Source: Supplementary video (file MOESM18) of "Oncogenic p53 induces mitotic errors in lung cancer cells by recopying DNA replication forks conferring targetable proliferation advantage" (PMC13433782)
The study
The authors compare human lung cancer cells carrying mutant p53 with p53-depleted or wild-type p53 cells, looking at DNA replication, cell division and responses to inhibitors of the checkpoint kinases Chk1 and ATM.

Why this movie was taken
It is the normal-cell comparison for the drug experiments. WI38 are normal human embryonic lung fibroblasts with wild-type p53. Four panels side by side, labelled in the frames from left to right: Vehicle, Chk1i, ATMi, Chk1i&ATMi. Elsewhere in the paper vehicle is DMSO, Chk1i is MK8776 and ATMi is KU-60019; doses for this movie are not stated. The images are greyscale and look like phase contrast, with no fluorescent marker apparent. The methods describe proliferation imaging with a 10x phase lens, one image every 5 min for 24 h; that this applies here is likely but not confirmed. No clock or scale bar is printed.

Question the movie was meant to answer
How do normal fibroblasts behave, divide and survive under each inhibitor, alone or combined, compared with vehicle?

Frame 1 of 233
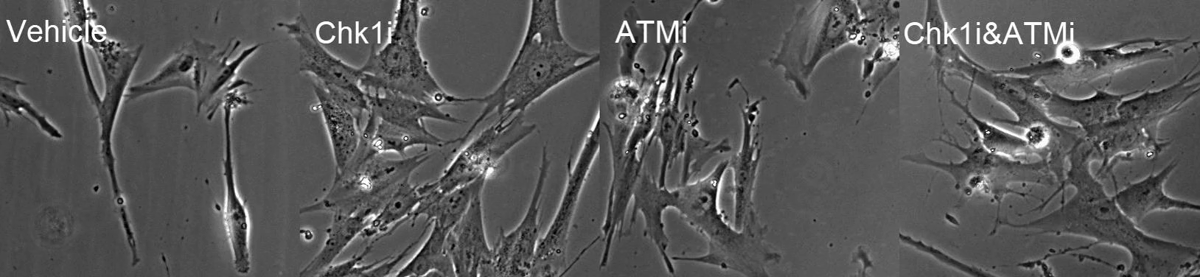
WI38 fibroblasts are mesenchymal cells that crawl on actin-rich protrusions, grip the substrate through integrin adhesions and drag a contractile tail. They should divide only after copying their DNA intact. Chk1, activated by ATR at stalled forks, restrains origin firing and holds back CDK1 until replication is finished; ATM answers double-strand breaks, partly by stabilising p53, which can induce p21 and arrest the cycle. With wild-type p53 and presumably little replication stress, these normal cells may tolerate losing either kinase, or both, better than p53-mutant tumour cells; that is what the movie tests.

At the outset most cells in all four conditions are adherent and in interphase: spindle-shaped in vehicle, broader and more crowded under Chk1i and the combination. In the ATMi close-up, a spread cell shows a nucleus with dark nucleoli, and a neighbour ends in a thin, kinked strand, probably a retracting tail. Two rounded, phase-bright cells sit in the combination field; they could be in mitosis or dying, and only their next steps, division or fragmentation, will tell. Time since drug addition is not given, and the vehicle field holds only a few cells, so starting differences in density and shape cannot be credited to the inhibitors.

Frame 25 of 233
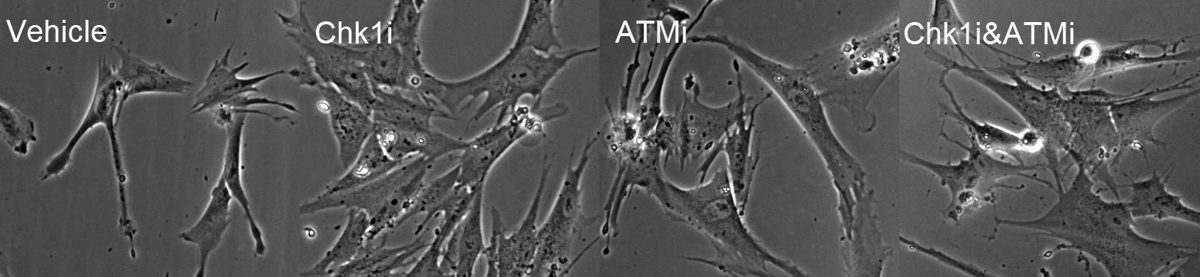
A normal vehicle-treated fibroblast completes a division here. The spindle-shaped cell pulls in to a teardrop at frame 2 and is a sphere by frame 4, as expected when CDK1 activity dismantles adhesions and cortical actomyosin tension rises, leaving thin retraction strands on the substrate. A faint darker band inside it at frames 6-7 may be aligned chromosomes. By frame 8 it is two touching, equal daughters, and both are flattening by frames 11-13, one back along the mother's former axis, probably guided by the adhesions those strands preserve. By frame 25 both are elongated and pulling apart. Sphere to two daughters takes about four frames, some 20 min if the 5-min interval applies, so this cell's chromosome segregation, cytokinesis and re-adhesion worked well.

Under ATMi, a fibroblast crawls into the open gap and stretches into a long spindle, so motility persists. The Chk1i cells stay spread and shift slowly; no division is evident in any inhibitor field. Both phase-bright bodies under the combination persist throughout without dividing, which argues against ordinary mitosis and favours arrested, dying or already dead cells present from the start.

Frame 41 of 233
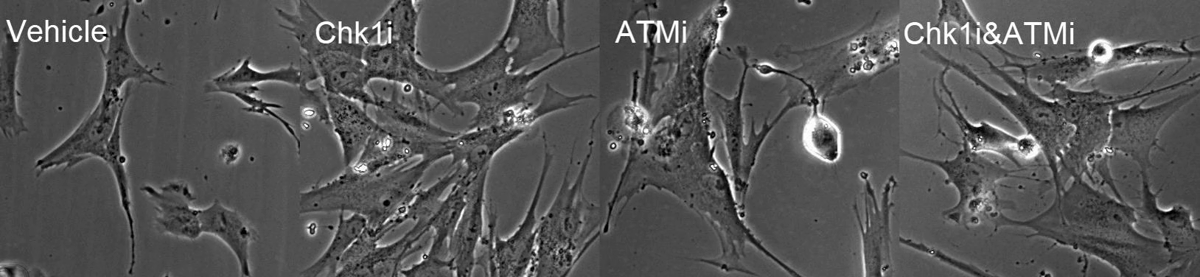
Under ATMi, the long fibroblast that had crawled into the gap now appears to enter mitosis. Its nucleus, with dark nucleoli, is clear through frame 30, becomes harder to outline as the cell narrows from frames 33-36, and is still faintly visible at frame 37. By frame 38 the body has thickened and become phase-bright, and by frame 41 it is a rounded body still tethered by a beaded retraction fibre. Fast rounding with no nucleus visible afterwards fits chromatin condensation and nuclear envelope breakdown, with CDK1 dismantling adhesions while cortical tension rises, although thickening alone would also hide a nucleus. Detachment or early death remains possible until it divides. If this is mitosis, ATM inhibition has not blocked entry in this cell. A neighbour extends a process toward the vacated substrate.

In vehicle, the lower post-mitotic material retracts its trailing attachment, leaves a small fragment behind and spreads a ruffled edge, showing continued migration. Chk1i cells shift modestly without rounding, and the combination's two bright bodies still neither divide nor respread, strengthening the case against ordinary mitosis.

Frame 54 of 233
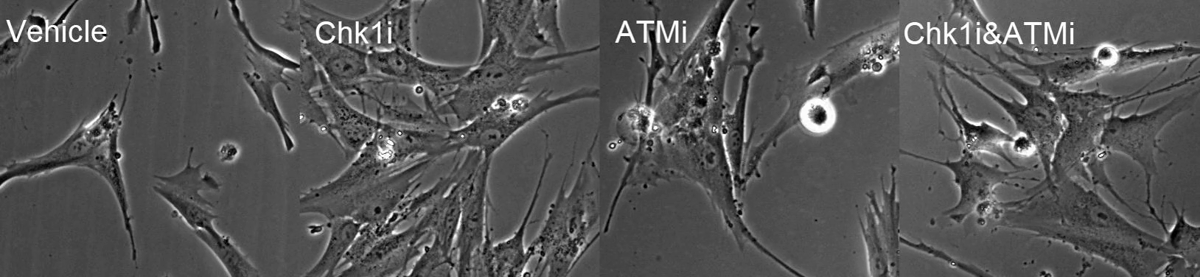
The ATMi-treated fibroblast finishes rounding but does not divide. Its tapered body is spherical by frames 43-45 and stays a smooth, phase-bright ball through frame 54, with no furrow, blebbing or fragmentation. That fits a cell held in prometaphase or metaphase, probably by the spindle assembly checkpoint while chromosomes attach, although chromosomes cannot be resolved here and early death remains possible. It has been round for at least about nine frames, whereas the vehicle cell went from rounded to two daughters in about four; one cell per condition cannot show that ATM inhibition caused the delay. Its long tether thins and breaks up, and the swollen end left behind flattens onto the substrate by frames 50-54. Neighbouring fibroblasts spread thin lamellae into the space beneath and beside it.

In vehicle, a branched fibroblast retracts its upper arm between frames 52 and 54 while its leftward process lengthens, a normal turn in migration. Neither Chk1i nor the combination shows a new division or evident death; both bright bodies under the combination persist unchanged.

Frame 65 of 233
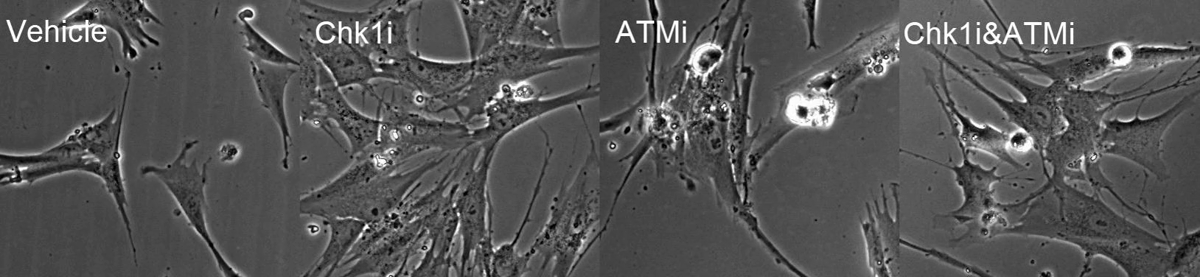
Two ATMi-treated fibroblasts enter anaphase within a frame or two of each other. The long-arrested cell stays a smooth sphere through frame 63, more than 20 frames after rounding. At frame 64 it is an oval holding two dark masses, the best sign that its chromatids have separated, and by frame 65 one side is heavily blebbed. The spindle checkpoint has presumably been satisfied, so APC/C has triggered separation, and actomyosin contracts while excess cortical pressure escapes as blebs. Apoptosis also makes blebs, so respreading must confirm survival.

A second ATMi cell, in the crowded cluster, pulls in from its former elongated shape at frame 61 and domes up by frame 63, trailing retraction fibres. At frame 65 it is an oval with two dark masses inside, which fits anaphase only about four frames after rounding. So ATM inhibition prevents neither mitotic entry nor, in this neighbour, a fast passage to anaphase, and the first cell's delay looks like its own.

The lower vehicle fibroblast broadens its front and draws out a tapered tail, so it is repolarising to migrate. Chk1i and combination cells show no clear division, and the combination's two bright bodies remain unchanged.

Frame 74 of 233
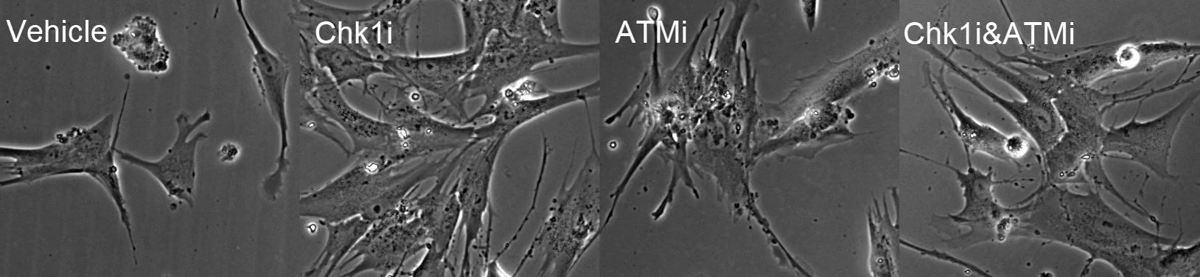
The second ATMi-treated fibroblast, in the crowded cluster, divides quickly: its oval splits into two bodies with a cleft between them at frames 66-67, and both flatten into the cluster by frames 69-71. Rounding to two bodies takes about five frames, like the vehicle division, so cytokinesis and re-adhesion work in this cell with ATM inhibited.

The long-arrested ATMi cell survives its own mitotic exit. It has two separate rounded lobes with blebs between them at frame 66, the blebs subside by frames 67-68, and by frames 69-74 it dims and flattens while a thin, ruffled lamella spreads along its lower side. This return of adhesion and protrusion, expected as CDK1 activity falls, argues strongly against apoptosis. Its daughters are still pressed together among overlapping neighbours, so failed cytokinesis remains possible.

In vehicle, the uppermost fibroblast loses its long tail between frames 68 and 69 and recoils into a ragged, granular, ruffled body. It is flat rather than a bright sphere, so abrupt adhesion loss fits better than mitosis; early death is possible. The lower vehicle fibroblast reaches its neighbour by frame 71, then retracts its long tail.

Chk1i cells and the combination's two bright bodies show no clear change in fate.

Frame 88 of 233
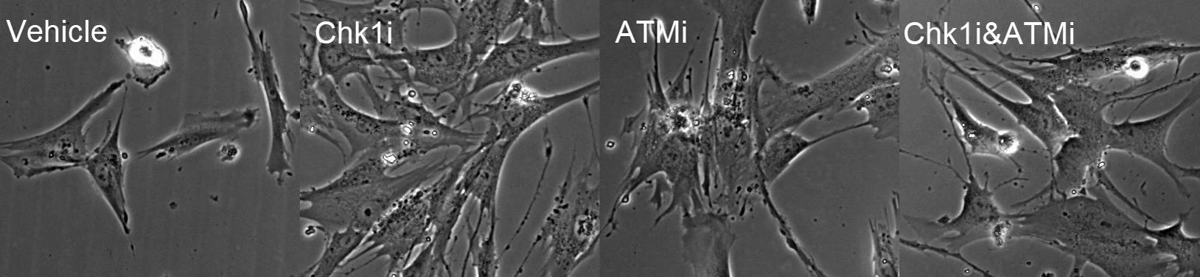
The long-arrested ATMi cell most likely finished its division. Its flattened mass lengthens from about frame 78 and draws out into two granular bodies; slits open between them by frames 84-86, and by frame 88 only a slender process joins them as they part. That is what two daughters crawling away from each other would look like, although their nuclei are not resolved and an overlapping neighbour cannot be wholly excluded. Cytokinesis after a prolonged mitosis would mean the checkpoint held the cell until its chromosomes could be separated, rather than killing it.

The uppermost vehicle fibroblast stays granular and ruffled through frame 80, then contracts into a phase-bright ball with a dark centre at frame 81, while a thin, ruffled skirt stays attached or lies beneath it. At frames 86-88 the ball bulges into a second bright lobe. Active protrusion at the skirt argues against death. Mitosis is possible, with the skirt belonging to this cell or to another underneath, but no daughters are resolved.

Its neighbours remain motile. The left fibroblast sends out a spike by frame 76 that lengthens into a broad arm, while the branched cell becomes a spindle and releases its tail from the junction by frame 88, probably a contact-driven repolarisation.

Chk1i and combination cells mainly shift; both bright bodies persist undivided.

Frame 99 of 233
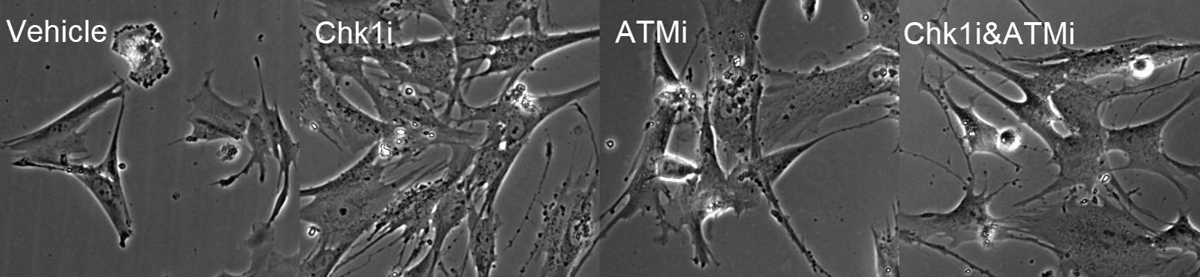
A fibroblast in the ATMi-treated cluster gathers itself in, probably to divide. A small opening appears between overlapping cells by frame 90 and widens steadily as this body withdraws its edges. From frame 95 it thickens, its borders become sharp and phase-bright, and it stays stretched between two neighbours by short tethers. Blocky dark material fills its middle at frames 96-98, and by frame 99 this lies as separate masses along the long axis. That sequence fits adhesion loss and cortical rounding in a cell too firmly tethered to become a sphere, with condensed chromosomes beginning to separate. Actomyosin contraction without mitosis would also pull the body taut, so two daughters are needed to settle it.

In vehicle, the uppermost fibroblast stays a bright ball through frame 98, with ruffled, blebbing margins on opposite sides by frame 95, then flattens at frame 99. Its protrusions argue further against death; whether it divided is not yet clear. The rightmost spindle shortens abruptly between frames 90 and 92 and sprouts several processes, while its neighbour fans out a lamella as they meet, probably contact-driven repolarisation.

Chk1i cells mainly shift, and the combination's bright bodies persist undivided.

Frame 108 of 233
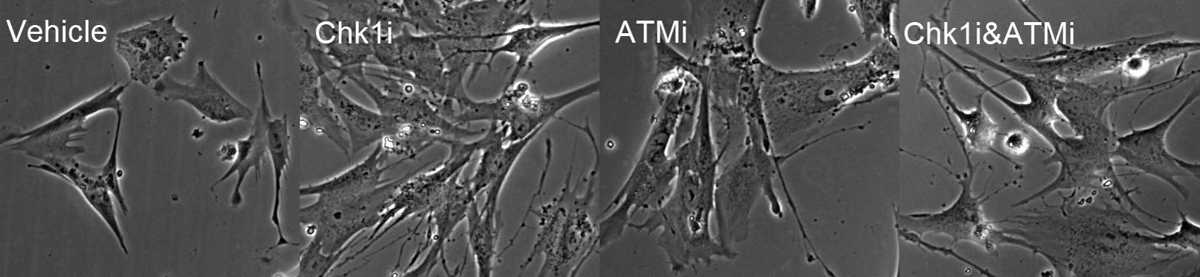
The taut body in the ATMi-treated cluster divides. At frame 99 it is one elongated mass; at frame 100 two rounded, phase-bright bodies occupy its place with a gap between them, one against the left fibroblast and the other, with a dark centre, against the central one. The left body flattens by frames 101-102 and the right by frames 103-104, and both merge into the cluster while a thin bridge between them persists. Splitting in one frame and respreading on both sides is what anaphase, cytokinesis and falling CDK1 activity produce, and is hard to explain by recoil of a single cell. From sharp-edged contraction to two bodies takes about five frames, so a further cell passes quickly through mitosis with ATM inhibited. To the right, the upper cell withdraws its edge, leaving a fringe of probable retraction fibres, while a broad cell spreads below.

In vehicle, the uppermost fibroblast flattens into a broad, ruffled mass. At frames 100-101 a dark mass with its own bright border sits apart from another dark body below, so it could hold two daughters or two overlapping cells; no boundary is resolved by frame 108. Its neighbour extends toward it and reaches its vicinity by about frame 107.

One Chk1i cell narrows and brightens at its edges, still unrounded. Under the combination, a fibroblast draws back from one bright body, which stays behind undivided, consistent with a dead or dying cell.

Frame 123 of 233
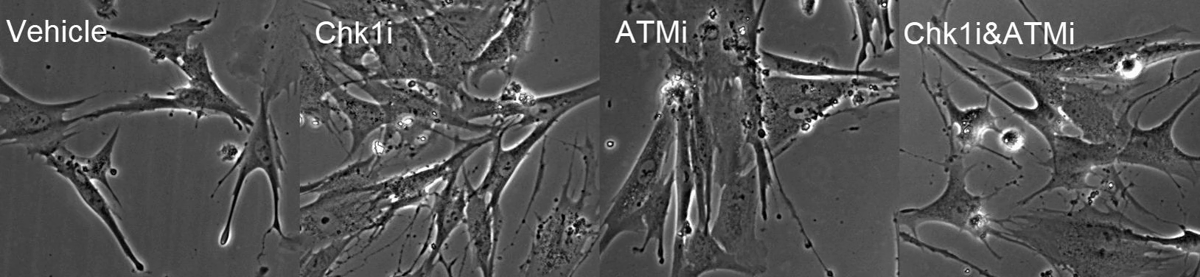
The narrowed Chk1i fibroblast completes a mitosis, the first clear division under this inhibitor. It contracts onto taut retraction fibres by frames 110-111, and a dark bar crosses it at frames 112-113, probably the aligned metaphase plate. It lengthens at frame 115, is two touching, similar rounded daughters by frame 116, and both are flattening side by side by frames 120-123. Contraction to two daughters takes about six frames, close to the vehicle division and to the quick ATMi ones. With Chk1 inhibited, chromosome alignment, cytokinesis and re-adhesion therefore still worked in this cell, fitting low replication stress. Premature entry or subtle DNA damage would be invisible here, and drug activity is not shown.

In vehicle, a bright cleft opens inside the granular upper mass from frames 116-119, leaving a spindle with its own process and a smaller granular body against the fibroblast that had crawled up. The mass therefore held two cells, either daughters of the cell that had rounded up or cells overlapping from the start. The horizontal fibroblast below sends out a long leftward process, while the lower cell pulls in its upper arm and becomes a spindle. ATMi cells stretch into narrower bundles with slit-like gaps, probably under tension. The combination's bright bodies remain undivided, and its spread fibroblasts only shift.

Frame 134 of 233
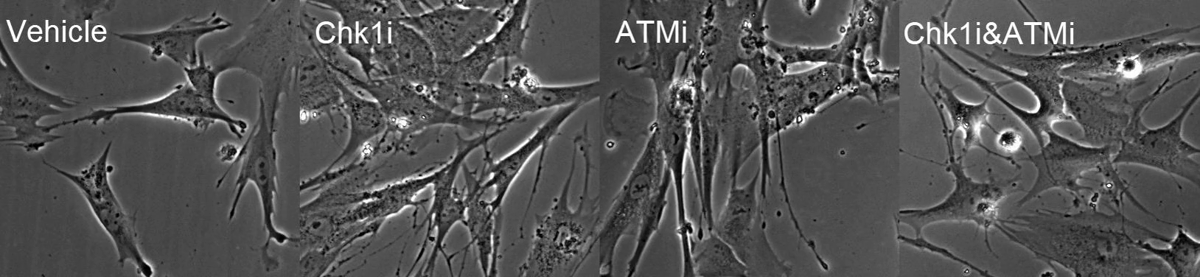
Contractile tension now pulls open the ATMi-treated sheet. A slit between overlapping fibroblasts widens from about frame 125 into a smooth, rounded window by frames 132-134, crossed by fine strands that are probably retraction fibres, while narrower openings form beside and below it. Steady widening with curved, bright edges fits lamellae under actomyosin tension retreating between fixed adhesions, rather than a cell dying or leaving. To the right, the broad cell draws in its lower edge, while a nucleus with a dark nucleolus remains visible. The granular, bright mound at the cluster's left stays undivided and dims somewhat, so its fate is open.

In vehicle, the right spindle withdraws its long, bulb-ended tail between frames 130 and 132 as a broad, thin cell spreads in alongside it. The lower cell shortens, and the upper pair separates to a narrow link, all ordinary migration.

No new division or clear death appears in any field. Chk1i cells only rearrange; under the combination, fibroblasts still shift around both unchanged bright bodies.

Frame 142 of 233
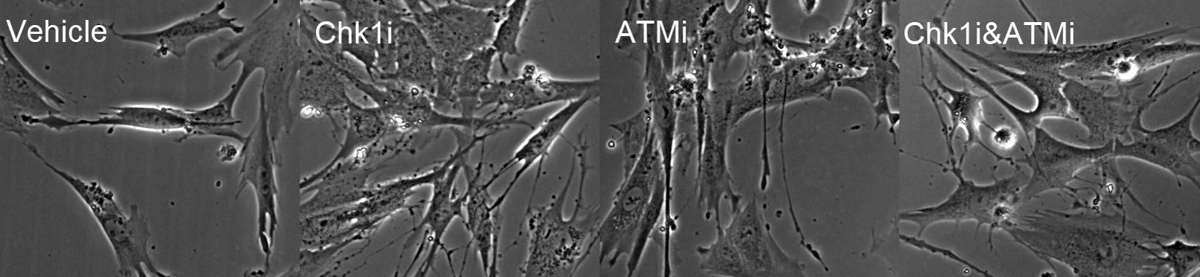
The ATMi-treated fibroblasts keep remodelling their edge, so protrusion and adhesion still work. The fibroblast at the cluster's right pushes a thick arm into open substrate from frame 135; it lengthens and branches by frame 139, and a thin sheet spreads beside its base. The broad cell next to it draws back part of its taut lower edge while lamella and small spikes spread along another part by frames 138-142, probably local Rac-driven protrusion balanced against myosin contraction. Long strands still tether the cluster.

In vehicle, the link between the upper pair breaks by frame 137: one cell stays a spindle and the other joins the horizontal fibroblast, which becomes narrow and phase-bright. The lower fibroblast broadens its top, then extends a long process toward its left neighbour.

A Chk1i spindle, among the lower right cells, shortens and brightens by frames 139-142. The earlier Chk1i division began similarly, but contraction alone would look the same. The combination's bright bodies remain undivided, and no field shows clear division or new death.

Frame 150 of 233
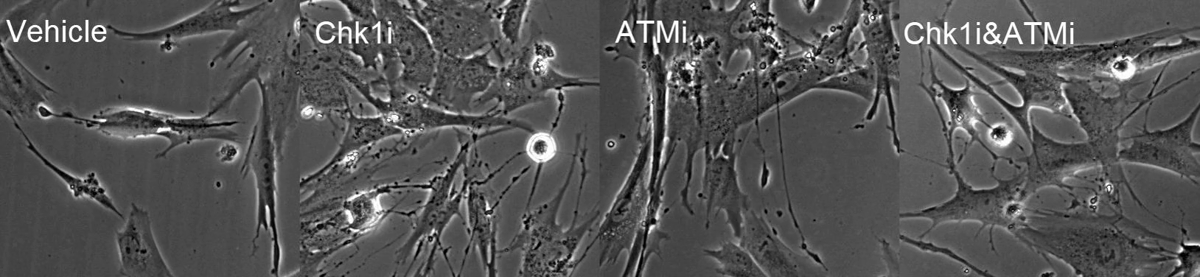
A second Chk1i-treated fibroblast has probably entered mitosis, which settles the earlier doubt about the shortening spindle. Its body is still elongated at frame 143, thickens by frame 145 and is nearly spherical at frame 146, then stays a smooth, phase-bright ball with a dark centre through frame 150. Adhesion disassembly and rising cortical tension, expected under active CDK1, would round it this fast, leaving a beaded upper tether and thin retraction fibres. It has not furrowed, and its chromosomes are not resolved, so the outcome is open. A Chk1i cell to its lower left also contracts into a bright, irregular body by frames 147-150, possibly another mitotic entry.

The lower vehicle fibroblast material separates between frames 143 and 147 into a granular, tethered body and a spread cell below. No rounding preceded this, so overlapping cells parting is likelier than division.

Under ATMi, a thin lamella at the left edge collapses into beaded strands by frames 145-146. The combination's bright bodies remain undivided.

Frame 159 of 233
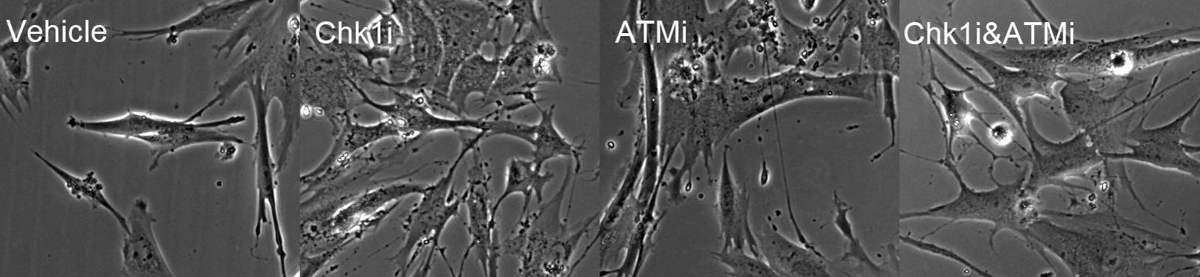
Two Chk1i-treated fibroblasts divide almost together. The spherical one stays a smooth ball through frame 153, is two touching, similar-sized daughters at frame 154, and both flatten from frame 156 into spread, many-armed cells by frame 159. Their first arms extend along retraction fibres left by the mother, so integrin adhesions kept there probably guide respreading as CDK1 activity falls; other cells respread the same way (PMC7614879). Sphere to two daughters takes about eight frames. The cell to its lower left, a taut, bright-edged polygon through frame 154, lengthens into an oval with two dark masses at frame 155, splits into two bodies at frames 156-157 and flattens by frame 159, some five frames after rounding. Three cells have now segregated into viable-looking daughters under this inhibitor. A further Chk1i cell, at the upper left, draws in from frame 157 and is compact by frame 159, probably another mitotic entry.

In vehicle, the horizontal fibroblast lets go of its bulb-ended left link by frame 153 and shortens. Under ATMi, the left bundle regrows a thin lamella over the edge that had collapsed, and fibroblasts crawl into the gap below the sheet, one appearing at its lower right from frame 155. The combination's bright bodies remain undivided.

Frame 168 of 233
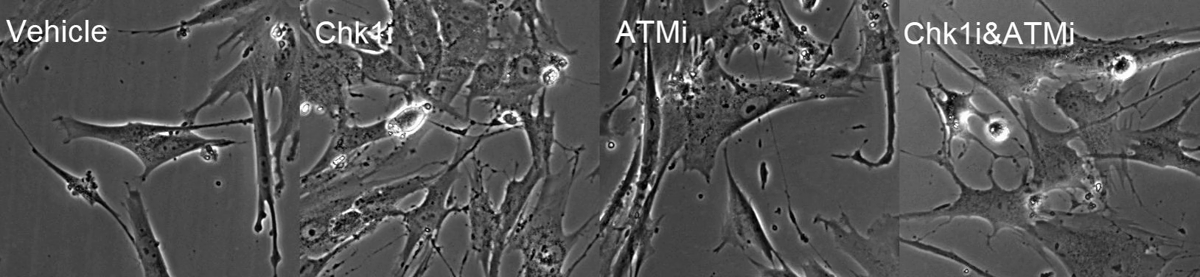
Division continues under Chk1 inhibition. The compact cell at the upper left rounds fully by frame 162, with a dark bar across it at frames 162-164 that is probably a metaphase plate. At frame 165 it is two bodies, a bright upper one and a darker lower one, and by frame 168 both are spreading with a bright border between them. It took about six frames from compaction to two daughters, so this is a further complete mitosis without delay.

Below it, the central Chk1i fibroblast keeps its long arm through frame 163, then gathers its body in by frame 165 and is a thick, phase-bright oval by frames 166-168, while the arm thins to a beaded strand. Collapse this fast, with attachments left behind, fits CDK1-driven adhesion loss and cortical rounding, so this is probably another mitotic entry; no furrow shows yet. A small bright knot far along the strand is probably stranded arm material, though a second contracting cell is possible.

In vehicle, the horizontal pair of overlapping fibroblasts broadens into a triangle, with a bright slit still marking the border between them. ATMi fibroblasts retract a small tail and extend a broad protrusion into the gap. Under the combination, fibroblasts rearrange around both undivided bright bodies.

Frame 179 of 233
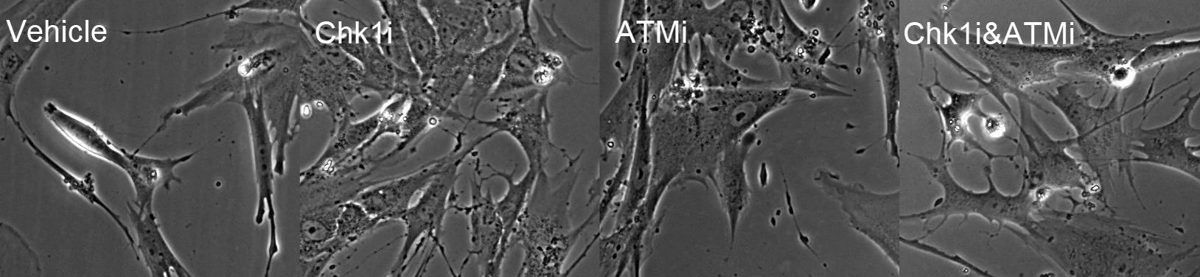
The Chk1i-treated fibroblast that had been gathering itself in completes division, confirming the suspected mitosis. A dark bar crosses the phase-bright oval at frames 169-171, probably its metaphase plate. At frame 172 it is two adjoining bright bodies, and both dim and flatten among their neighbours by frames 175-179, a bright seam still between them. Oval to two daughters takes about six frames, so mitotic exit, cytokinesis and re-adhesion again work without delay under this inhibitor.

In vehicle, the overlapping horizontal pair comes apart as bright clefts open between its cells from about frame 170. One narrows into a thick spindle, phase-bright along its edges by frames 176-179, while the granular one sends a process to the lower fibroblast, touching it by frames 174-177. No rounding came first, so this is migratory separation rather than division.

Under ATMi, the spindle in the gap joins or overlaps the sheet, a broad lamella advances at the lower right, and a hooked tail retracts by frame 179. The combination's bright bodies remain undivided.

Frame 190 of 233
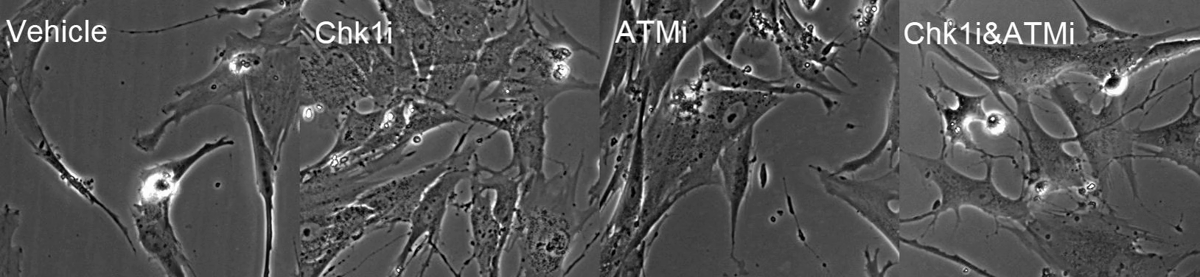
A vehicle-treated fibroblast, the thick spindle, probably divides. It is still long at frame 181, shortens to a bright oval at 182-183 with a condensed dark centre, and at frame 185 is two equal, rounded lobes joined at a waist, each with its own dark mass. That is the picture given by the first vehicle cell and the Chk1i cells at cytokinesis, and four frames from spindle to two lobes is only slightly faster than theirs. The lobes then crowd against the granular fibroblast: at frame 186 they are still two, at 187 they overlie as one elongated bright body, and by frames 188-190 a single bright body is clear. One daughter may lie over the other or have begun to flatten into the neighbour; furrow regression into a binucleate cell is the main alternative, and separate respread daughters would decide.

The upper fibroblast's process loses contact with the cells below by frames 181-183, then fans into a thin, ruffled lamella, so protrusion recovers quickly after detachment.

Under ATMi, an arm at the right edge curves down toward a spread neighbour by frames 186-190. Under the combination, the fibroblast beside one bright body becomes more compact; both bodies remain undivided. Chk1i cells show no clear new division.

